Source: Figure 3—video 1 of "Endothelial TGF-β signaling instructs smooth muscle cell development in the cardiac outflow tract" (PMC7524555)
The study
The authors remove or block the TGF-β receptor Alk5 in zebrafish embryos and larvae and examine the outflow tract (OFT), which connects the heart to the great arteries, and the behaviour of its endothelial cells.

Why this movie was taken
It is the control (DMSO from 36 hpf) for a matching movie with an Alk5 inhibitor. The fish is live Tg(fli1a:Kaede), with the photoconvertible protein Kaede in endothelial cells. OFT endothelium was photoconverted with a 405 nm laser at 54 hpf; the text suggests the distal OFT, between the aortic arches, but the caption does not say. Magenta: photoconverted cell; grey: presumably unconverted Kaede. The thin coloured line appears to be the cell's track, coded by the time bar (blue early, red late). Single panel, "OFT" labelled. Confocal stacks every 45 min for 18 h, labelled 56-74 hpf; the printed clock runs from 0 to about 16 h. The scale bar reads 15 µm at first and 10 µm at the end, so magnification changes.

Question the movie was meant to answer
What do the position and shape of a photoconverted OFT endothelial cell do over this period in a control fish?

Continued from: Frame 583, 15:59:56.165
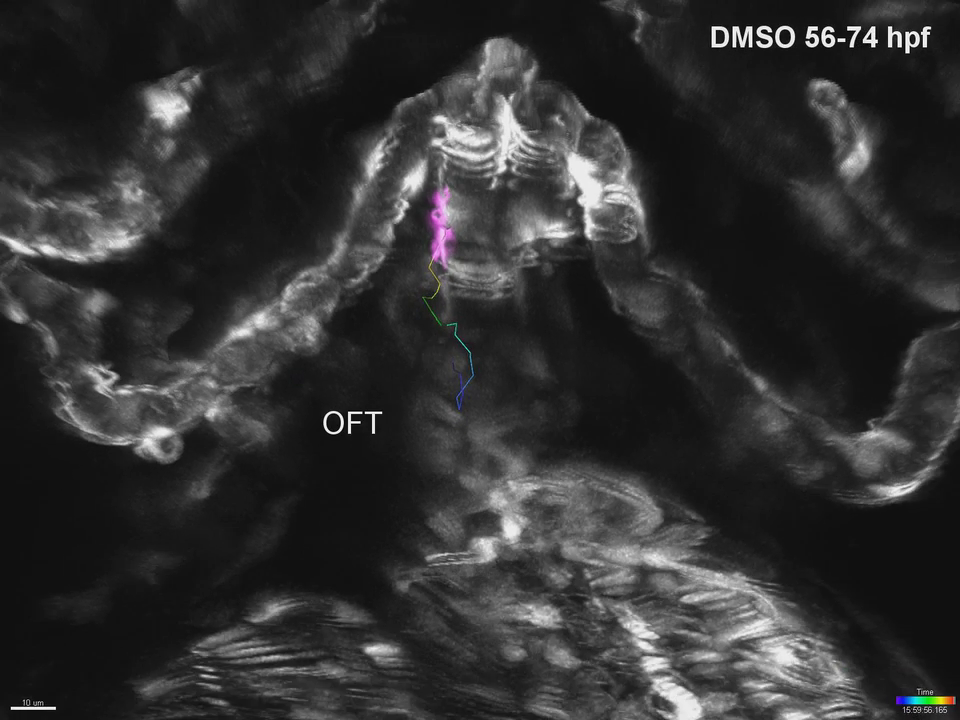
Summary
The OFT endothelium lines the conduit from ventricle to arch arteries, where it faces pulsatile flow; vehicle treatment leaves Alk5 uninhibited. At 0 h the photoconverted cell was compact, its bright body about 7-8 µm across, in the distal OFT with a fainter heart-facing part that brought its length to about 12 µm. By 3:22 it had stretched to about 15 µm along the OFT axis, mainly toward the heart, so its centre had dipped heartward. It then narrowed with its arch-facing end leading, and by 6:10 its rear had drawn forward, leaving a bent cell about 10 µm long. The sequence resembles protrusion followed by rear retraction, although no cytoskeleton was labelled. It made little headway from about 7 to 9 h as a broad wedge, then lengthened again and ran toward the arches, fastest between about 12:30 and 14:20. By 16 h it was an axial strand about 18 µm long beside the distal OFT wall, displaced 30-36 µm in projection. Endothelium nearer the arches moved the same way and, until at least 8 h, farther, so growing or shifting tissue probably carried the cell for much of the path. The closing frames repeat the 16 h image at changing tilt and magnification.

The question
Partly answered. In this control fish the cell moved away from the ventricle to the junction with the arches, roughly 2 µm per hour net, and ended slender along the OFT axis, about one and a half times its starting length if its faint part is counted. Compare the compact cell in the 0 h views, the stretched cell at 3:22, the wedge near 8:45 and the strand at 16 h. The path included an early heartward dip and a mid-course pause, and elongation was not steady. The movie does not separate crawling from transport by tissue growth: a neighbouring Kaede patch moved about 25 µm by 8 h while the cell moved about 12 µm, and unconverted endothelium was hidden for the middle hours. One cell cannot represent the lining.

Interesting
The OFT itself probably lengthened. The cell's distance from the ventricle's upper border rose from roughly 25 to 55 µm, while that border hardly moved and the arch roots came to lie farther from the heart. The patch ahead of the cell outrunning it to 8 h fits a tissue stretching away from the heart. Confidence is moderate, given tilt and beating. Tracking several converted landmarks in 3D would separate stretch from migration.

The cell's early lengthening toward the heart could be probing before it polarised toward the arches, or passive wall stretch. In zebrafish arteries of this age endothelial cells mostly place the Golgi upstream of the nucleus [PMC4895482], whereas this cell was displaced downstream, so a Golgi reporter would be informative. Confidence is moderate for the shape change and low for its cause. Heartbeat-gated imaging with a mosaic membrane and F-actin reporter, with flow reduced, would test it.

The converted signal fell until about 7 h and then recovered past its starting level, although nothing was being newly converted by design. The cell therefore probably changed depth or orientation, which would also alter its apparent width. Confidence is moderate. At 16 h Kaede is strong around the distal chamber but dim in the OFT nearer the heart, which could mean regional differences in fli1a activity, or only depth, motion or loss of unconverted Kaede after conversion. Confidence is low. Fixed, cleared hearts with a nuclear endothelial reporter and smooth muscle staining could distinguish these.

